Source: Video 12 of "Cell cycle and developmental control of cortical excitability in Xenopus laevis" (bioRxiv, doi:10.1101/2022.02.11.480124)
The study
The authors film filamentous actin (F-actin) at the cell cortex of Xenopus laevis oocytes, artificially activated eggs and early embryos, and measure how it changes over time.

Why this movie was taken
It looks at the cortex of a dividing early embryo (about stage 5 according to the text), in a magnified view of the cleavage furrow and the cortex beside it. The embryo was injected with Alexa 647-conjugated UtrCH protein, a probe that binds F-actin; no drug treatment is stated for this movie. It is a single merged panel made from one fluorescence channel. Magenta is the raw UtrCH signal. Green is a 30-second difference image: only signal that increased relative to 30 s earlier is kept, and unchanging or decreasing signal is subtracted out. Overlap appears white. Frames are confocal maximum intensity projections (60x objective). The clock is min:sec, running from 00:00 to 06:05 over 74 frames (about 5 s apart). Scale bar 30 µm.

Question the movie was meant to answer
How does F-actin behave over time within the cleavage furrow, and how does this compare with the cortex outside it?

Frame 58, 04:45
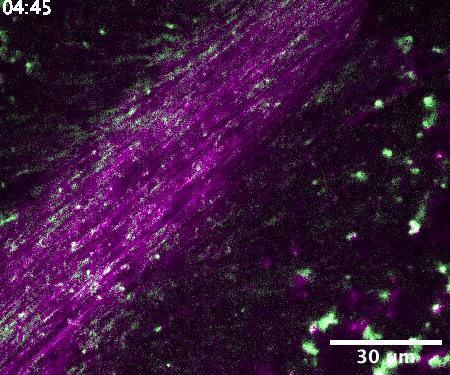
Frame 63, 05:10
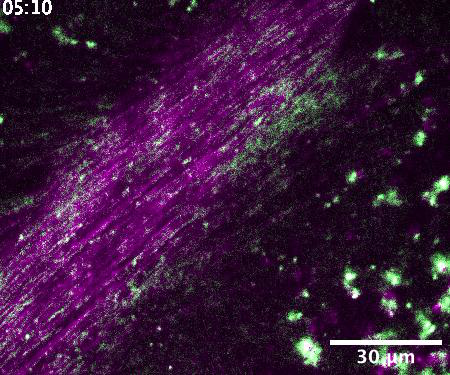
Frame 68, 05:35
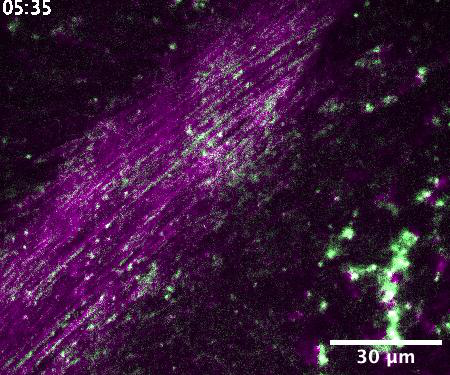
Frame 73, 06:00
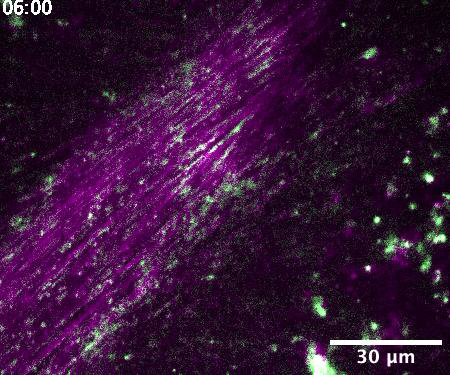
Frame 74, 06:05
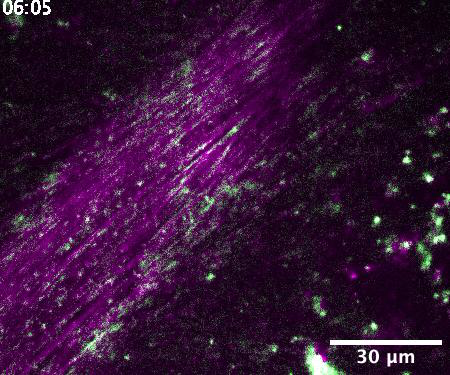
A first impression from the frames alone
A furrow assembly wave starts at or just outside the band margin, then travels into and along the cables. A faint mesh of gain appears beside the near margin by 04:50. It grows to a zone roughly 35-40 µm long by 05:10, then its strongest part shifts about 25 µm along and into the band by 05:35, near 1 µm/s. Nearby cables drift several times more slowly, and raw UtrCH rises and falls with the zone, so transport alone is a poor explanation. Equatorial Rho is usually expected to peak centrally, so ignition at the edge is unexpected. Flank-type excitability may cross into the furrow and be taken over by its cables. Separate ignitions in sequence remain possible.

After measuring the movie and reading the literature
Furrow actin wave brushes the band's edge once
In one dividing frog embryo, one wave of actin build-up began near the edge of the division furrow and ran along it, but starts counted over the same film (8-13 of 29-32 near an edge) show no detectable edge preference, so this is most likely an ordinary furrow wave of the kind the paper already describes.

This is one event in one furrow of one embryo. Rho, depth and other furrows, which the claim needs, cannot be tested here.

The movie shows the actin band of a cleavage furrow in a frog embryo. The first reader saw a zone of new actin appear beside the band near 04:50, grow, and move into it, and read it as a wave that starts at the edge and crosses in.

The zone is real. Green is a 30-second gain of the magenta channel, and raw signal alone reproduces the event, growing to 44 um long by 05:10. Sliding cables alone do not explain it: they move at about 0.15-0.24 um/s, the zone's centroid at 0.54 um/s, and patches followed with the cortex brighten in sequence, most then fading. Cortex about 10 um further out stays flat, which disfavours tilt, although a dark corner at the upper right and a small rise in the zone's dimmest pixels leave some room. The quoted 1 um/s includes a hop between two foci.

The edge-to-centre story is weaker. The start point was part of the band one to two minutes earlier; the edge withdrew past it, leaving a dim skirt. Within a frame another focus appeared inside the band. The arrival map fits no single front, and the gain later drifts outward. In its favour, at the far end of the zone the edge leads the interior by 4-6 frames, and in that third of the band the near side leads the core by 15-25 s over the whole movie; the middle third shows the reverse.

If edges were special, starts should gather there. A census that includes this event put 8-13 of 29-32 births within 5 um of a margin, about what area predicts. An earlier, faulty version leaned to the edge (8 of 14, P=0.09), and a fixed threshold favours the bright core, so a weak bias could hide.

The simplest account is one more cycle of the furrow waves the paper reports. Similar stripes run earlier through the same rows, and Figure 6 plots such waves from this recording. Margin periods near 135 s are longer than the paper's, on a coarse estimate. Movie 11 is the same recording. No passage read in the source or three related papers says where furrow waves start; two key papers could not be opened. Takeover of flank excitability by cables is untested.

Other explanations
1. Edge ignition with a front crossing into the band: about 12%. For: earliest half-rise at (40,10) and the near-side lead in the +u third. Against: a core birth within one frame, no edge excess in the census, later outward drift.

2. Flank-type excitability invading the furrow and being taken over by cables: about 2%. No active patch is seen joining the start zone; cortex about 10 um beyond it stays flat; the paper reports the two regimes as exclusive. Takeover itself is untested.

3. Cable transport as main cause: about 2%. Local flow of 0.15-0.24 um/s is 28-44% of the centroid speed, so it contributes, but brightness still rises in tracked patches. Patch matching there is only moderate (correlation 0.38-0.5).

4. Marginal cortex tilting into the projected volume: about 4% as main cause. Against: outer cortex flat, patchy rise. For: a dark corner advances at upper right, and the zone's dimmest pixels rise a little. May shape the losses at fr 68-74.

5. Display or difference artefact: under 1%; raw reproduces it.

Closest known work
Nearest: the source preprint 10.1101/2022.02.11.480124 (opened): same embryo, same furrow waves. What is left as new: only where waves start within the band, and here that is one event plus a null census.

PMC9206115, Michaud 2022 (passages opened): RGA-3/4 and F-actin waves inside and outside frog furrows, low-amplitude wavelets during starfish ingression, difference kymographs; no edge start in the passages read.

PMC4905281, Goryachev 2016 (passages opened): model turning excitable waves into a stable furrow by raising Ect2; start sites not addressed in the passages returned.

PMC10918254, 2024 (passages opened): names furrow and non-furrow waves, both Rho-dependent; no start sites in the passages read.

Bement 2015 (PMC4849138) and the published source version (PMC9635278) could not be opened, so edge starts could be described there.

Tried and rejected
- First census needed very large space-time components and found 1-5 events (1-2 near the margin); insensitive.
- Second birth detector missed the focal case at one setting and crashed before finishing; at its lowest threshold it gave 8/14 near the margin, P=0.09. After repair it finds the focal birth at (40-41, 10), fr 58-59, and the excess goes.
- Brightest-point speed rejected: the peak hops between foci.
- Row-to-core lag as a test of inward travel: correlations mostly 0.15-0.4 off the core and sign differs between thirds.
- Plane fit to arrival times: R2 0.50, so no single front speed is claimed.

